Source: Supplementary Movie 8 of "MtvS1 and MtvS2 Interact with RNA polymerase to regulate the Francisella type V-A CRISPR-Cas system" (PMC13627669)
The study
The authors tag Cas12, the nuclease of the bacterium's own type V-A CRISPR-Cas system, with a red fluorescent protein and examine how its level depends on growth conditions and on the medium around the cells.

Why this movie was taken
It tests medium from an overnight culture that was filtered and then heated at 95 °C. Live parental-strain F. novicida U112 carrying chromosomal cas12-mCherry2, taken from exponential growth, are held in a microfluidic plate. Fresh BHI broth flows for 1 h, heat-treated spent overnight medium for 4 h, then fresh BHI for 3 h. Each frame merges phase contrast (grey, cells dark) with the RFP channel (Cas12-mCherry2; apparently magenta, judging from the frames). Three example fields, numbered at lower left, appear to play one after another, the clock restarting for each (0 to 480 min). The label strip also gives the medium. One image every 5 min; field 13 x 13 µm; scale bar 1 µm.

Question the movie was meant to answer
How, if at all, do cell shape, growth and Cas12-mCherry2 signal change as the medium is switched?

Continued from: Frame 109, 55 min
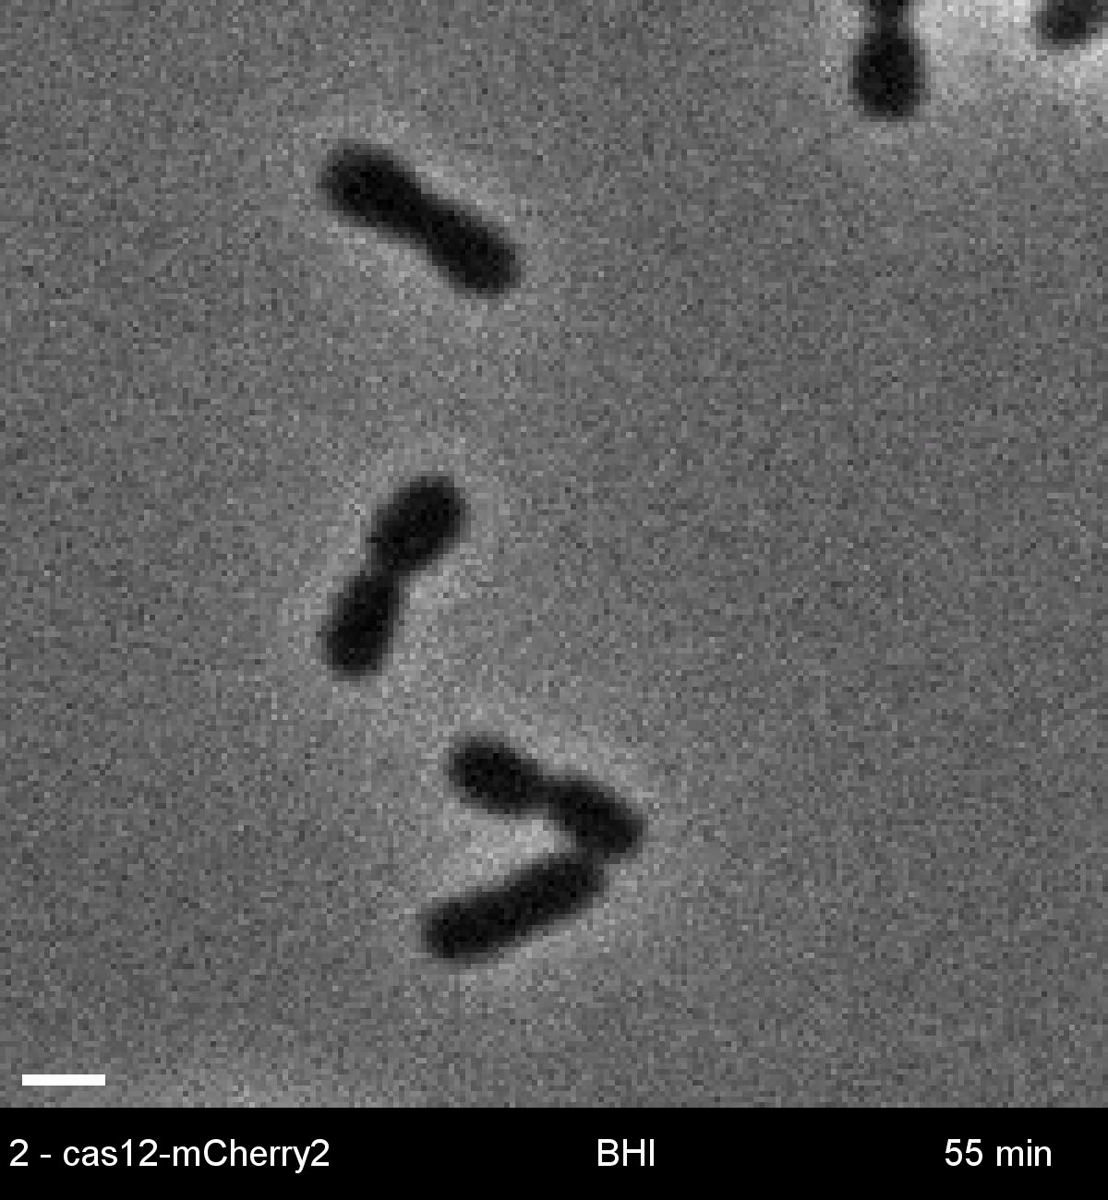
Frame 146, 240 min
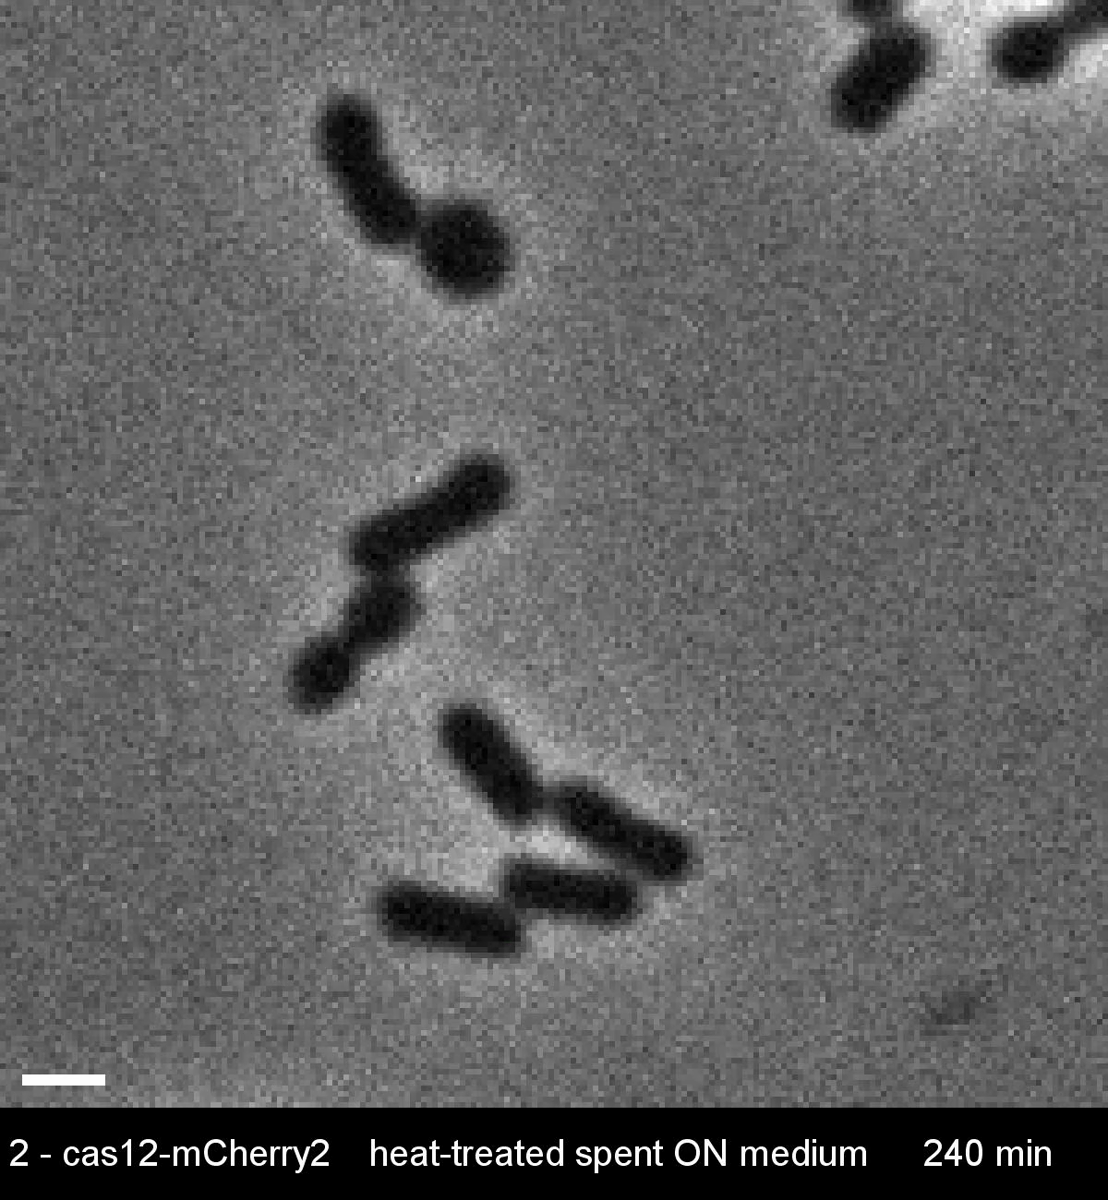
The cells carry their ongoing divisions through the switch, then barely grow and mostly change shape in heat-treated spent medium. By 85 min all four cells have split or nearly split into daughter pairs, so spent medium does not block late constriction, though some may have finished before it arrived. Most daughters lengthen, fastest before about 145 min, for example from 1.1 to 1.7 µm in the lowest pair, while narrowing from roughly 0.9 to 0.65 µm. Narrowing offsets much of the lengthening: the group's total area rises only about 10% from 100 to 240 min. Reduced wall synthesis or osmotic adjustment could contribute.

One middle-pair daughter, about 2 µm long, constricts deeply between 210 and 240 min. Division is therefore still possible when growth is almost stopped, probably using envelope and chromosomes made earlier. In other starved bacteria, extremely slow growth with continued division gives short, near-coccoid cells [PMC6385201].

One top daughter goes the other way: it steadily shortens and widens from about 100 min and is round by 240 min. Shortening with widening at nearly constant area points to true rounding, which in the companion movie with unheated spent medium affects most cells.

Cas12-mCherry2 gives no recurrent or cell-wide signal, repeating the absence of strong induction.

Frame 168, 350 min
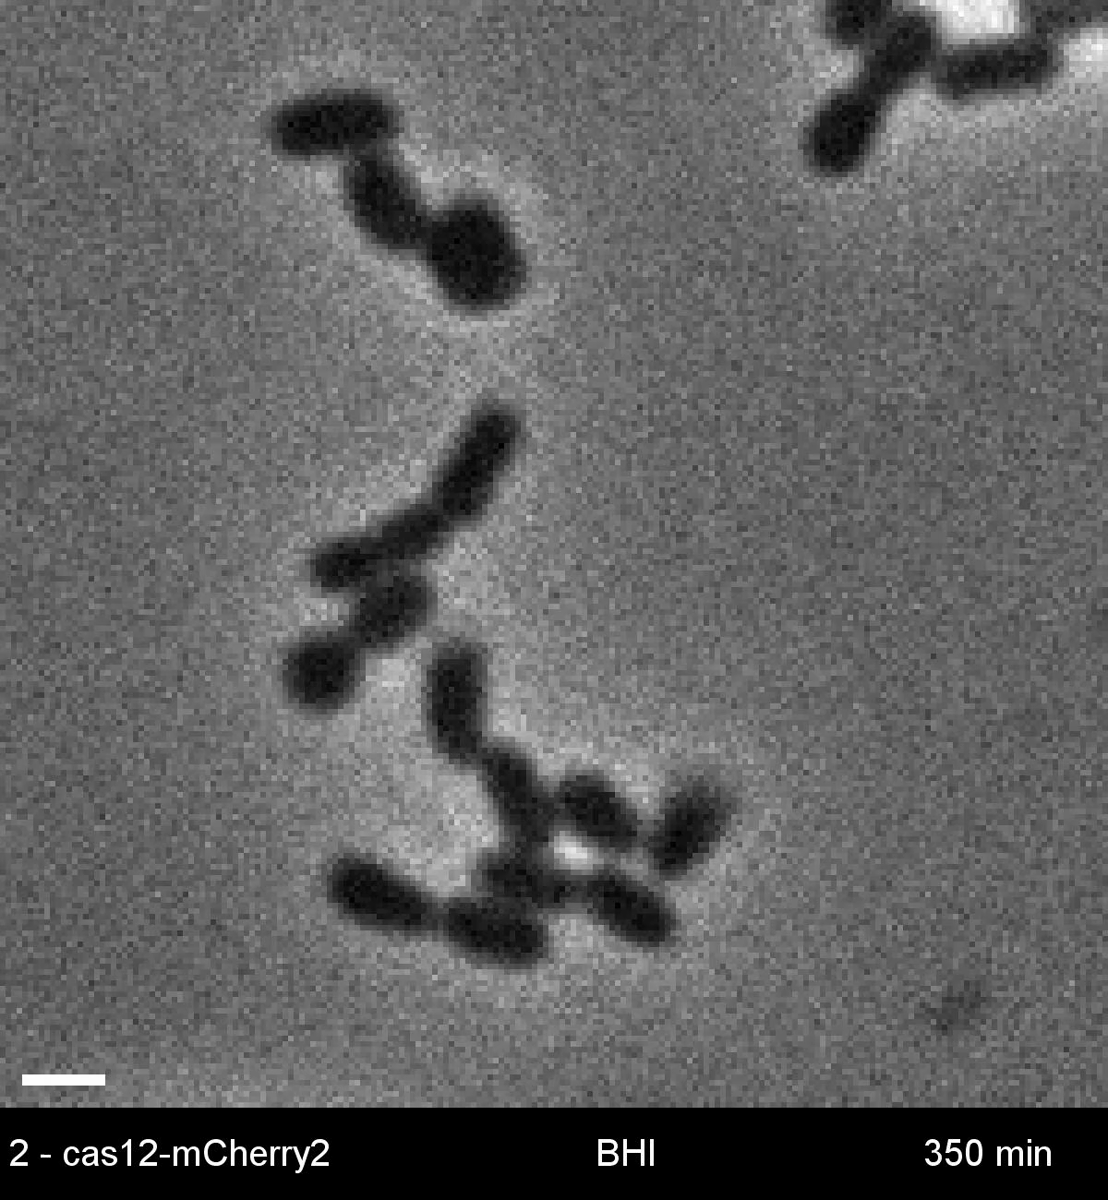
The cells finish a few slow divisions in spent medium, then divide almost in unison once fresh BHI returns at about 300 min. The other middle-pair daughter pinches between 240 and 275 min and looks nearly separated by 295 min, before the switch, so spent medium slows division without blocking it. The four lowest cells barely change until shortly before the switch, yet all have split by 350 min, giving eight offspring roughly 1.0 to 1.4 µm long. Little added length preceded these divisions, supporting the idea that slowed cells were waiting late in their cycle, perhaps needing only nutrients and precursors to finish their septa. The elongated top cell also divides.

The round top cell lengthens to about 1.4 µm yet stays about 1.1 µm wide, so it resumes growth without regaining rod width. One offspring of the first middle-pair division also remains nearly round and hardly grows, so rounding and slow restart may go together in some cells.

Cas12-mCherry2 forms no cell-wide signal during late exposure or regrowth; a single faint pixel inside a middle cell at 295 min is too little to interpret.

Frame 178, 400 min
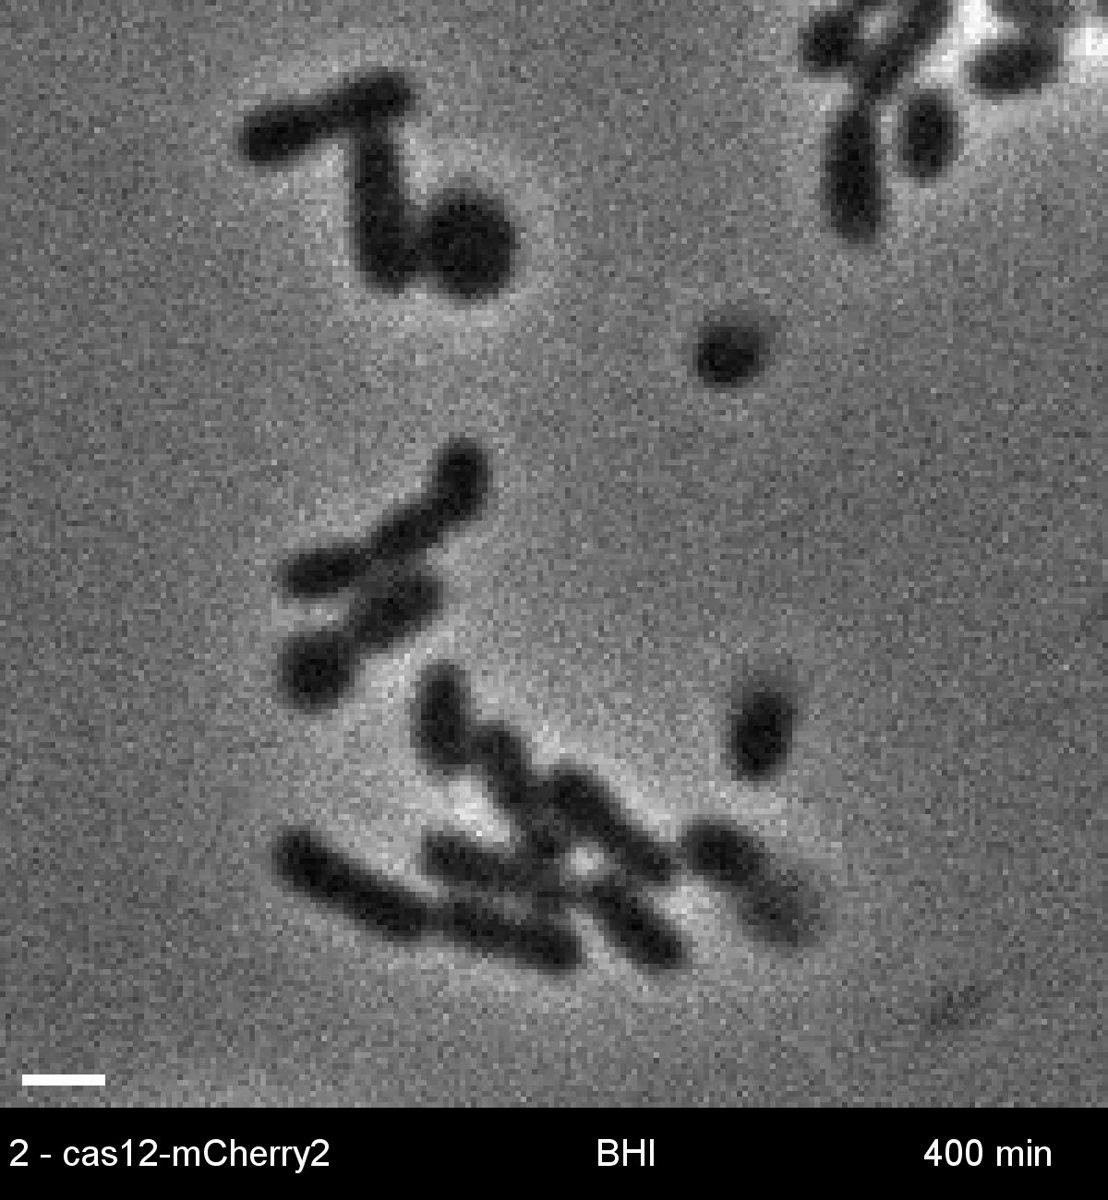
The cells are growing again about 100 min into recovery, adding length before a second round of division. The lowest newborn goes from about 1.35 to 2 µm in 50 min, and the two slimmer top cells from about 1.3-1.4 to 2 µm, one with a waist. That is a length doubling of roughly 1.5 h, still slower than the hour or so before treatment, so biosynthesis is largely but not fully restored. In the middle group, the upper rod pinches by 385 min and its outer daughter leaves by 395 min, while the lower pair barely grows. In the neighbouring group near the field edge, one rod splits by 390 min.

The round top cell stays about 1.1-1.3 µm across without net elongation or constriction. Its rounding began in spent medium and resembles the response to unheated medium in the companion movie, from which most cells return to rods; disturbed wall synthesis is a plausible cause.

The uppermost cell of the lowest group lifts a pole out of focus, then is abruptly shorter by 385 min, probably because a daughter detached. Its sister at the cluster edge pivots about one pole, most likely passively in the flow. The two cells newly lying apart are probably such detached offspring, although arrivals are possible.

Cas12-mCherry2 remains undetectable.

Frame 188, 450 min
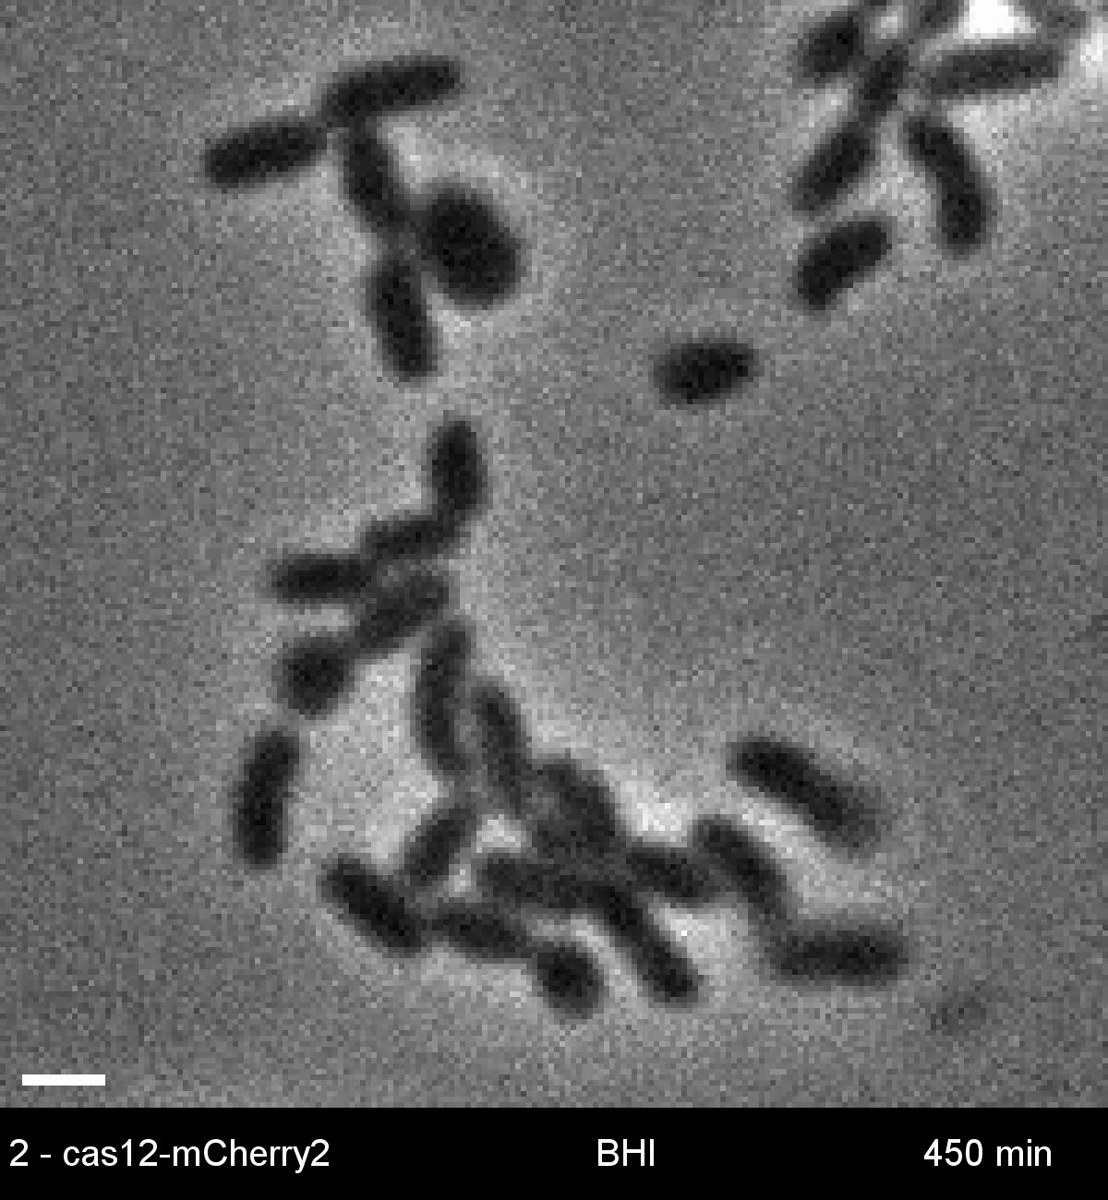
The lineages complete a second round of division in fresh BHI, most about an hour or more after their first, so regrowth is sustained rather than just a release of delayed septa. The lowest rod, about 2 µm long at 400 min, divides between 425 and 435 min. One daughter then swings free and comes to rest near the middle group, probably carried by flow. Several cluster neighbours and the slimmer lower top-group rod also divide. The middle group lags after shedding a daughter, with little growth and no clear new division, so recovery is uneven.

The round top cell now lengthens along one axis to about 1.6 µm while staying about 1.2 µm wide. It is therefore growing as a broad, stubby rod, and no constriction shows. Many newborns remain slim, near 0.65 µm, so division and elongation recover before width. Apparent lengthening of the free cell beside the lowest cluster may partly be settling.

Cas12-mCherry2 remains undetectable.

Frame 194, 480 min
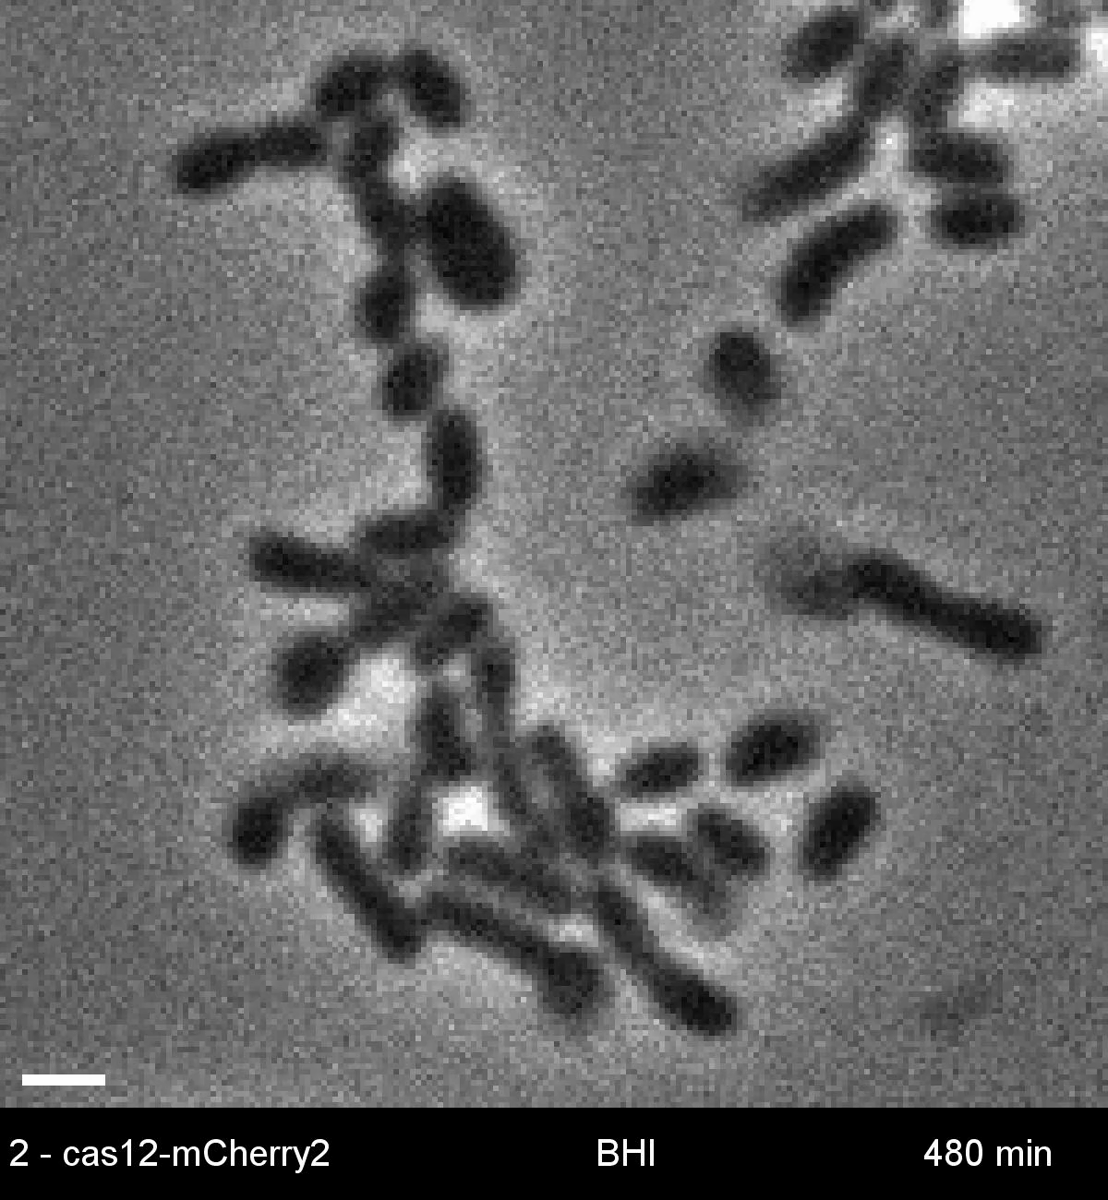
The cells keep growing and dividing in fresh BHI through the end of this experiment, confirming sustained recovery. The free cell beside the lowest cluster constricts and separates by 465 min, so its earlier lengthening included real growth. In the top group, the four slim rods split or become deeply waisted between about 470 and 480 min, and a neighbouring-group cell divides by 465 min. The middle group still divides little, so recovery stays uneven. The dividing top rods are only about 1.6 to 1.9 µm long, versus at least 2.6 µm in one cell before treatment. Division size has therefore probably not fully recovered.

The broad top cell reaches about 1.7 µm without constricting, so it grows but its division remains delayed. One rod leaves the lowest cluster and a chain appears nearby, perhaps detached and carried by flow.

Cas12-mCherry2 again gives only isolated single-frame pixels, so this second field also shows no visible induction during exposure or recovery.

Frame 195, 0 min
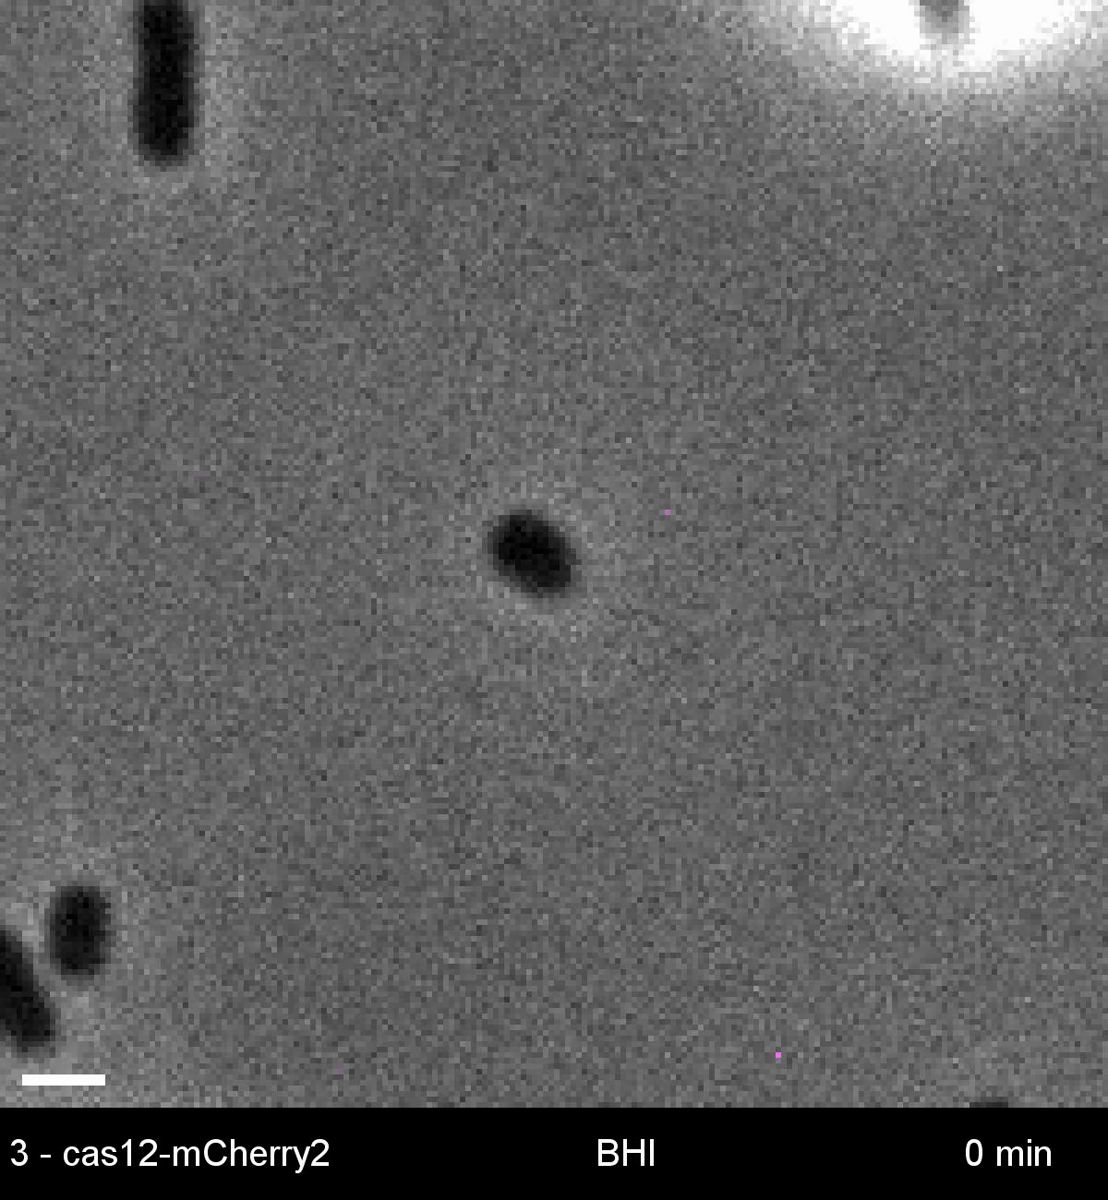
The movie restarts with a third, independent set of exponentially growing cells in fresh BHI, so nothing here descends from the second field. The isolated central cell is a short oval of about 1.2 by 0.8 µm with no waist. It is close in size to the first founder and probably early in its cycle. A rod cut off by the field edge is at least 1.9 µm long at a similar width, so it has probably grown further toward division. A short cell of about 1.1 µm lies beside a longer, partly cropped one; they may be sisters, but one frame cannot show that. All are evenly phase-dark, with the fuller width of untreated cells rather than the slimness seen during spent-medium exposure in the second field.

Cas12-mCherry2 is undetectable in every visible cell, and the only bright pixels lie in empty medium. The low baseline therefore holds across all three fields, and the central cell offers a clean lineage for a further test.

